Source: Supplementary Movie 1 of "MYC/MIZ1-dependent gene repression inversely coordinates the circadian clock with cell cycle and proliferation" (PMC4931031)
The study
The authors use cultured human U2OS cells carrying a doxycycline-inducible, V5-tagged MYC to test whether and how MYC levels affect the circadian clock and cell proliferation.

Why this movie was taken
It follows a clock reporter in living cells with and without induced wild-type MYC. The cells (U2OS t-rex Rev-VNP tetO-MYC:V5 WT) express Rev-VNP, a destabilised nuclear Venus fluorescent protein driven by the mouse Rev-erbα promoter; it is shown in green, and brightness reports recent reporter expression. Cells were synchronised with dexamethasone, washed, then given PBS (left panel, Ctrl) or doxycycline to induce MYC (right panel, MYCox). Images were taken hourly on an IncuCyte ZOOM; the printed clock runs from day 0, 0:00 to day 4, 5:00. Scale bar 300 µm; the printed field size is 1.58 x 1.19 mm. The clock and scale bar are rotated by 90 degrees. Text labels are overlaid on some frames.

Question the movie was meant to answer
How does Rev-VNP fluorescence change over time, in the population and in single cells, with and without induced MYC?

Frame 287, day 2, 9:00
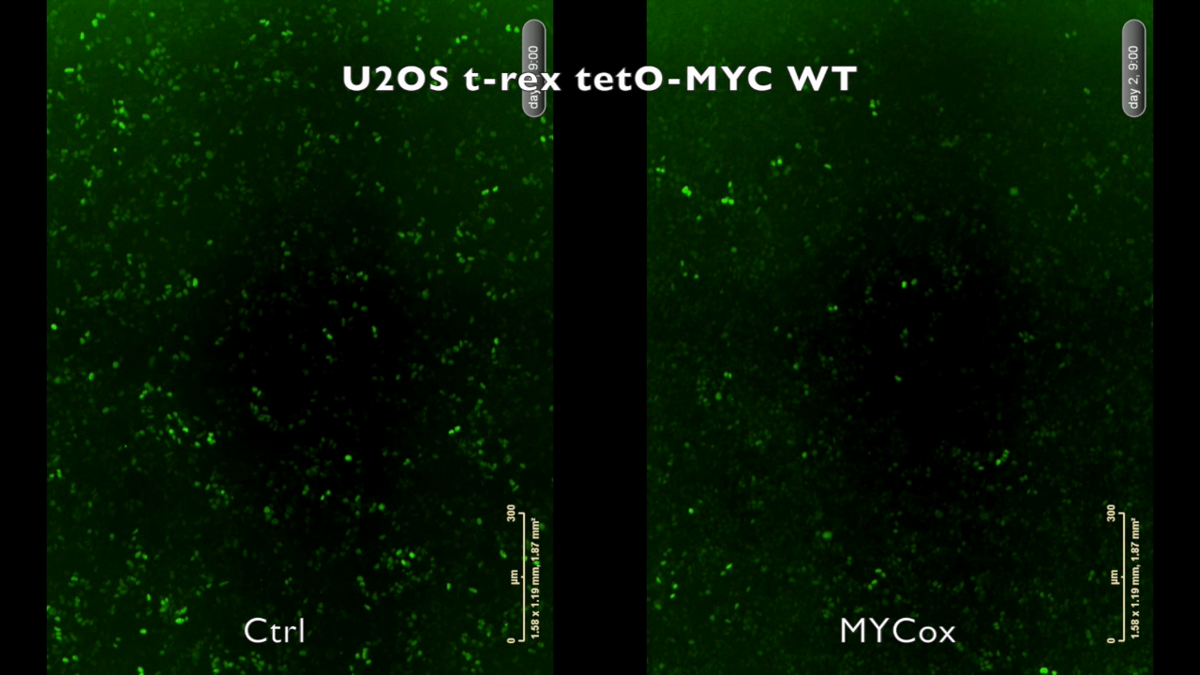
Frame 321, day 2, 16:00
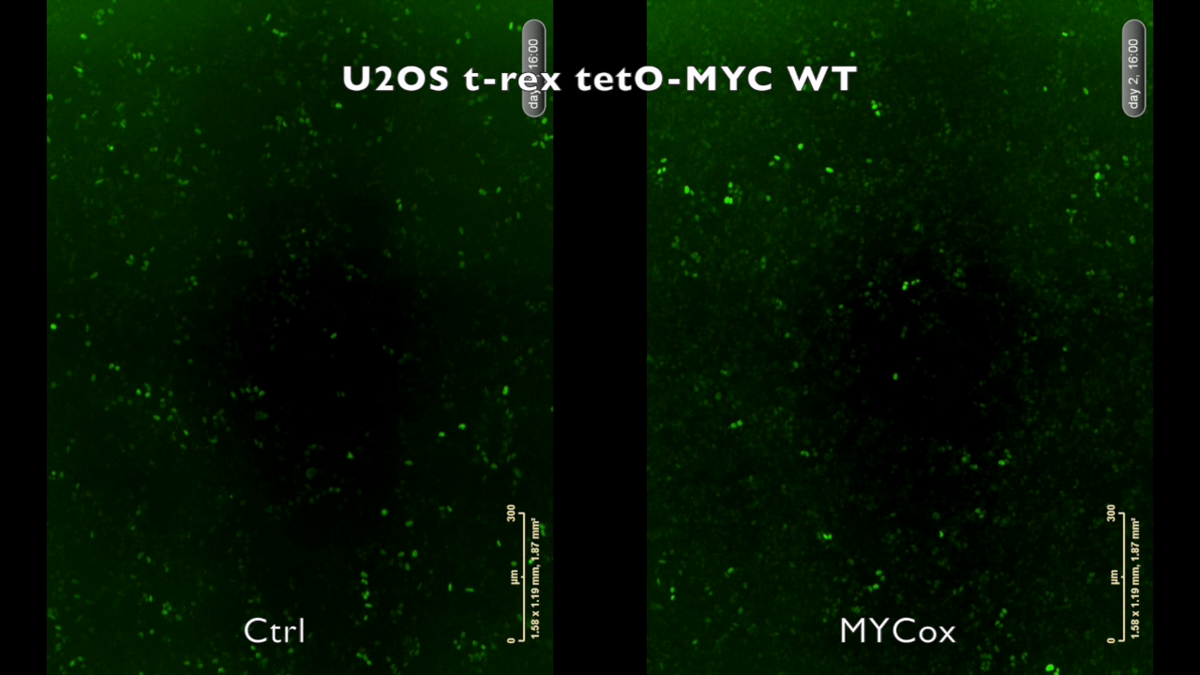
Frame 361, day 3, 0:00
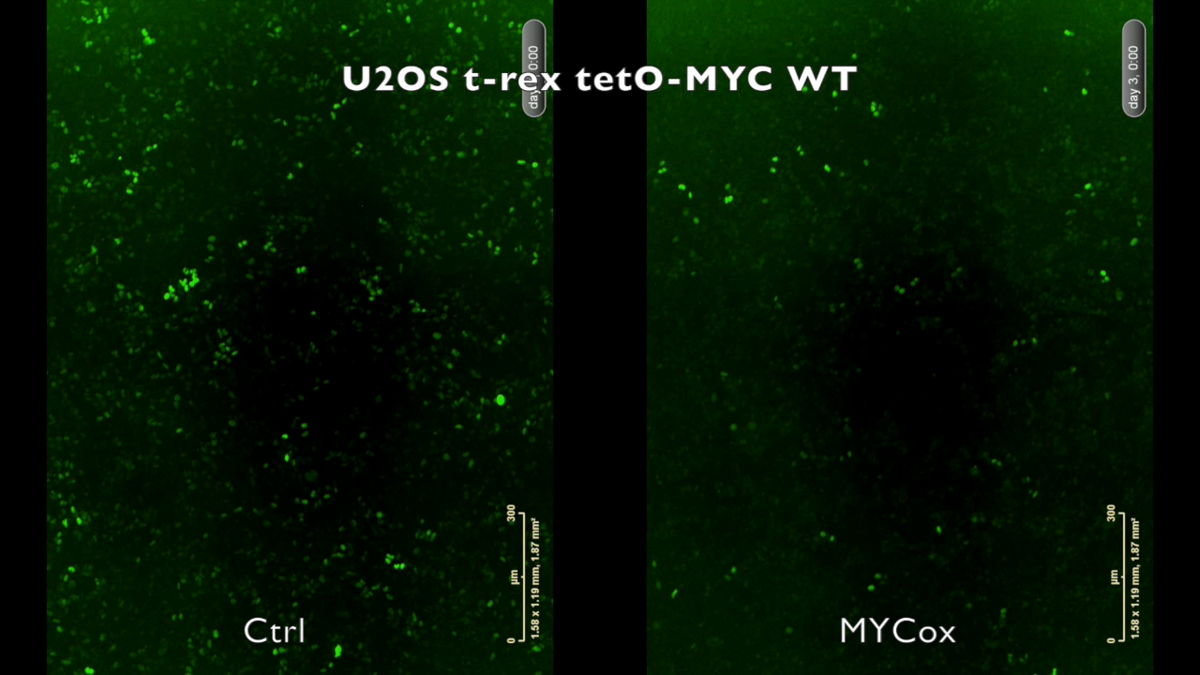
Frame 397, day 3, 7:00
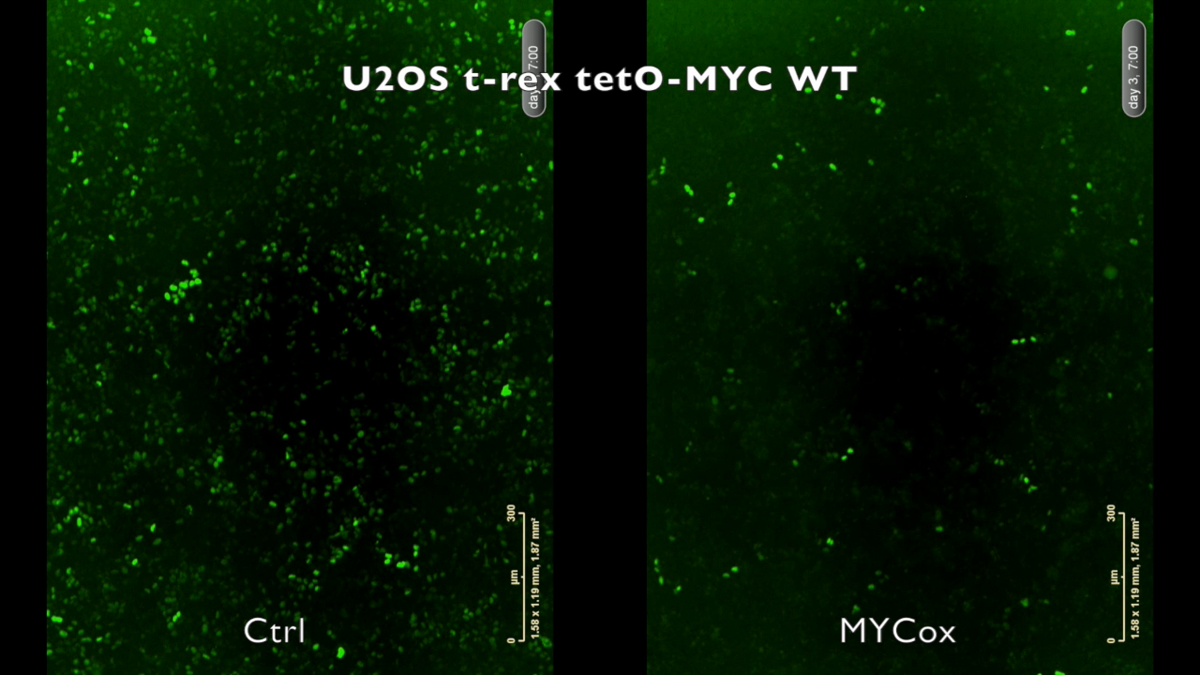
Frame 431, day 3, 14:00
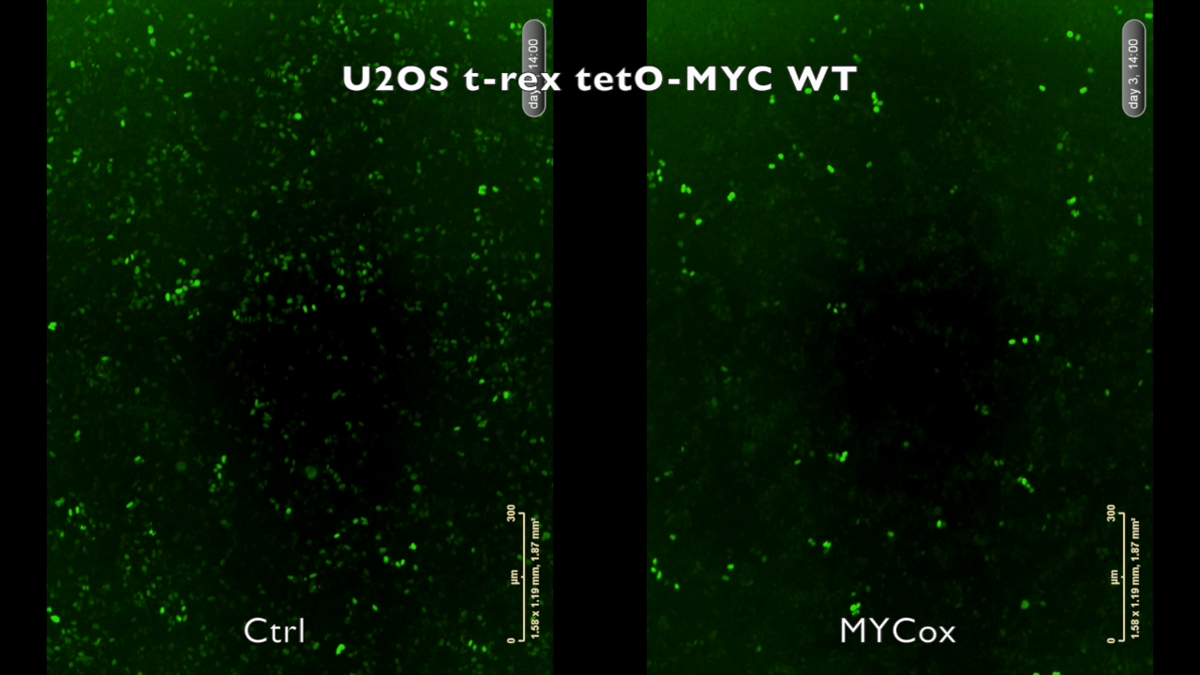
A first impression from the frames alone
Some late bright MYCox cells were already bright near 50 h, then stay put without visible cycling or division. Seen: in the close-up, a bright pair can be followed in nearly every tile from about 49-52 h to 101 h. It moves only about 10 µm net, stays lit through two control troughs and crests, and does not visibly become more nuclei. Earlier one MYCox nucleus moved 20-25 µm in an hour. The notes date the split to about 75 h, but this pair was among the brightest as the population left its plateau, so part of the minority was set apart about a day earlier. The row of three brightens only from about 70 h, which suggests more than one entry time. Inference: these cells may have left the cell cycle (arrest or senescence), so that Venus is not diluted and the promoter is fixed on. They could also have silenced MYC, or be dying cells with stable fluorescence. Control cells also move little once crowded, so low motility alone is weak evidence; lack of cycling combined with lack of division is stronger.

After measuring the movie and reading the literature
A few MYC-induced nuclei skip a reporter trough
In one field of cells with MYC switched on, 21 of 22 tracked bright nuclei kept their clock-reporter glow through a trough in which most bright control nuclei faded, although most late-bright nuclei that could be traced back had dipped once before.

What could not be settled comes first: there are no MYC, viability or cell-cycle labels, only one wild-type MYC field, and I did not count late divisions in control. Causes are therefore inferred.

The first reader saw a bright pair in the MYC-induced field that stayed in place from about 50 h to the end, and suggested early set-aside, perhaps arrest.

The pair is real. Two groups fit the description; both can be followed hourly to 101 h with 8-9 µm net movement. They dip by up to a third near or after the first control trough and not near the second; the display ceiling makes this a lower limit. One pair most simply arose by a division at 47-49 h, so it was born just before it became bright; I saw no later split.

I then chose nuclei only for brightness at a control crest and asked how many kept at least 70% at the next trough. From 80 h: 21 of 22 MYC nuclei, 9 of 46 controls, 0 of 15 V393D controls, 1 of 7 V393D-MYC. From 54 h: 6 of 10, 2 of 19, 2 of 37, 1 of 18. The same tracker sees deep dips in the other three panels. Against this, 2 of 10 MYC nuclei from 54 h fell below half, some controls persisted, control tracks were lost more often, and half the V393D-MYC tracks from 80 h were lost. V393D cells received doxycycline too, but are a separate line, so this supports rather than proves dependence on MIZ1.

The timing changes the story. Traced back, 12 of 19 late-bright histories dipped, with a median minimum at 68 h, and rose again by about 78-84 h; only one then dipped again. A few were already steady by 50 h, but most made one more dip. These were chosen for being bright at the end, so they describe past, not odds. A much slowed rhythm is not excluded.

Two supports for the first reading fail: movement overlaps control, and bright control nuclei are just as clustered. Arrest alone would not explain steady signal, because non-dividing fibroblasts keep cycling. MYC silencing predicts cycling. Death or failed protein turnover stays open; one bright nucleus broke up at 98-101 h.

The paper plots only whole-well curves for this condition. The nearest work reports raised, non-rhythmic REV-ERB-alpha in bulk U2OS MYC-ER cells. I found no report of a steadily bright minority, in a limited search.

Decisive: raw images from several wells, with V5, BMAL1, EdU, p21 and viability stains at 100 h.

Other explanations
1. Arrest or senescence, no dilution (first reader), ~20%. For: no clear split in the inspected groups. Against: the reporter is destabilised; non-dividing NIH3T3 cells keep cycling at 23.7 h (PMC4299496). No marker, and no control division count.
2. Pre-death or stressed cells with stable Venus, ~20%. For: one bright nucleus swells and fragments at 98-101 h; detected MYCox nuclei fall from 1,203 (44 h) to 319 (76 h), by dimming or loss. Against: many stay lit for 20-50 h.
3. Display, tracking, field or cell-line artefact, ~10%. Peaks are compressed; the tracker can hop between neighbours; control losses are higher; the V393D line is a different stable line. Against: the same tracker finds deep dips in three panels.
4. A slowed or delayed rhythm with its next trough after 101 h, ~5%. A 24 h cycle from the 68 h dip would reach a trough near 92 h, which 18/19 do not show; a period beyond about 33 h is not excluded.
5. Cells that silenced MYC, ~5%. Against: they should cycle like control; 21/22 keep their signal at 90-94 h.

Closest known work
Nearest: PMC10491404 (opened in passages): in U2OS MYC-ER, MYC raises NR1D1 (REV-ERB-alpha) and removes its rhythm, by bulk qPCR. Same direction (high, non-rhythmic). Left as new: only a minority is high in single nuclei, and its timing after one more dip.
PMC4931031 (opened, source): same cells; population blunting and early transient Rev-VNP activation; no late bright minority found.
PMC4299496 (opened in passages): Rev-Erb-alpha-YFP in single NIH3T3; non-dividing cells still cycle. No MYC.
PMC6299096 (opened in passages): sisters share fate ~80% under cisplatin; bears on pairing only.
PMC13232071 (opened in passages): c-MYC reporter and model in U2OS; passages do not describe single-cell heterogeneity.
PMC9603916 (abstract opening only): Nr1d1 and senescence in mouse heart cells.

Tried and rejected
First tracking run included overlay text as constant 'nuclei'; discarded and rerun with text masked. Neighbour pairing as MYC-specific: rejected, control is equally paired. Low motility: rejected, hourly steps overlap control. Apparent splits in backward tracks at 76, 88 and 100 h: viewed; the 88 and 100 h ones are touching nuclei that separate; the 76 h one is ambiguous. Stage drift: hourly shifts up to ~2.5 px, corrected in tracking. A check returned nothing (probably timed out). Not done: division count in control; tracking in Movie 3.

